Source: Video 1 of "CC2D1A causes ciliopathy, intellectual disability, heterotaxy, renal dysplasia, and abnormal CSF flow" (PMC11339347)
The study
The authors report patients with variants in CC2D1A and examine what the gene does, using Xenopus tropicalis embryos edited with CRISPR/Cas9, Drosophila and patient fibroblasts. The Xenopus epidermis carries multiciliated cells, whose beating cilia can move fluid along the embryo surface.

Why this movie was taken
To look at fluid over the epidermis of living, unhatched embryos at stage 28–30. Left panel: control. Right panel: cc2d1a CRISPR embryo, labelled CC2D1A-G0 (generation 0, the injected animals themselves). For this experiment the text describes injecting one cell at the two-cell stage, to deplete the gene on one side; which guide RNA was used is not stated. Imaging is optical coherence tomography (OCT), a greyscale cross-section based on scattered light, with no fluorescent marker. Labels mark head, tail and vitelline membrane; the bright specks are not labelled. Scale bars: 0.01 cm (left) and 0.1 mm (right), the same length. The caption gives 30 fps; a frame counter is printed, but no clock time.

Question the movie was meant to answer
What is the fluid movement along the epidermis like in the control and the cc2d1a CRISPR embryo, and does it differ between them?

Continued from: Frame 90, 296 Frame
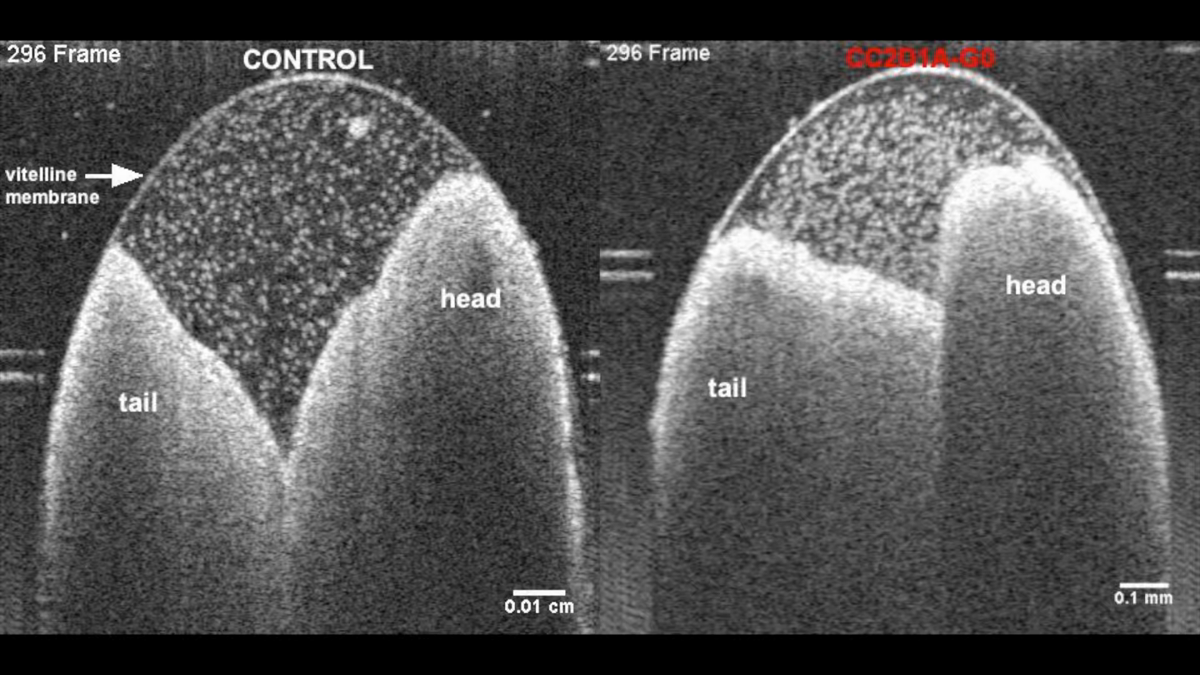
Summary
In Xenopus, epidermal multiciliated cells drive fluid from head to tail along the skin (PMC7616087). In the control, the perivitelline fluid shows that current and its return as one closed loop throughout the movie (0–296). Fluid descends the head skin into the cleft (about 100–170 µm/s), leaves along the tail skin (about 190–225 µm/s, locally up to about 270) and returns beneath the vitelline membrane from tail to head (50–60 µm/s), taking 30 fps as real time. Speeds fall toward the still membrane and toward slow centres in the middle of the pocket, and the pace does not change. A large clump entering the section at about 196 rides the return stream toward the head at the same speed as its small neighbours. Ordered flow this fast and steady, in a pocket where viscosity would quickly stop leftover motion, is best explained by beating cilia. In the CRISPR embryo, particles around the head and under the membrane's apex stay nearly in place for the whole movie, at about 2 µm/s or less once small section shifts are allowed for. Only fluid above the mid-tail skin creeps, at up to about 10 µm/s.

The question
The movie answers it for these two embryos. The control has brisk, directed flow along the epidermis with a closed return (0–296; the clump shows the return in 206–296). The CRISPR embryo has almost none: its fastest fluid is some twenty times or more slower than the control's, and much of its pocket is still. Flow across the section cannot hide a current on the head side, because the same particles persist there from 0 to 296. Weakened ciliary drive fits best, but thicker fluid, a crowded or gelled suspension and the shallower pocket remain possible. With one embryo per condition and one-sided, mosaic editing, the movie alone cannot attribute the difference to cc2d1a, and unresolved cilia leave it unknown whether they are missing, short, misoriented or poorly beating.

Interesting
1. The CRISPR embryo keeps a weak circulation above its mid-tail skin (0–296). Fluid rises from the skin, turns toward the tail and sinks along the tail-side membrane, the opposite sense to the control's loop. A few unedited or misoriented multiciliated cells could drive it, as could settling or gentle heating by the imaging light. Confidence: high for slow movement, moderate for its sense, low for cause. Test: map flow, then stain cilia and a lineage tracer in the same embryo.

2. The CRISPR embryo's fluid has a particle-poor margin about 40 µm deep beneath its membrane from the start (0–296). The fluid there barely moves, so poor mixing may preserve it, but earlier settling or a clear layer of secreted material could have made it. Its particles look brighter and larger than the control's yet are about equally numerous per area. Confidence: high that it persists, low on cause. Test: stir or inject tracer beads and see whether they enter the margin and move freely, which would also test for gelled fluid.

3. The control's skin pumps fluid at up to a few hundred micrometres per second without the embryo visibly turning. Flow over exposed epidermis has been measured at about 400–600 µm/s (PMC8233316, PMC12155070), so the closed pocket may slow it, and contact with the membrane may hold the embryo. Confidence: high for flow and stillness, low for restraint. Test: image flow and rotation before and after membrane removal or ciliary inhibition.

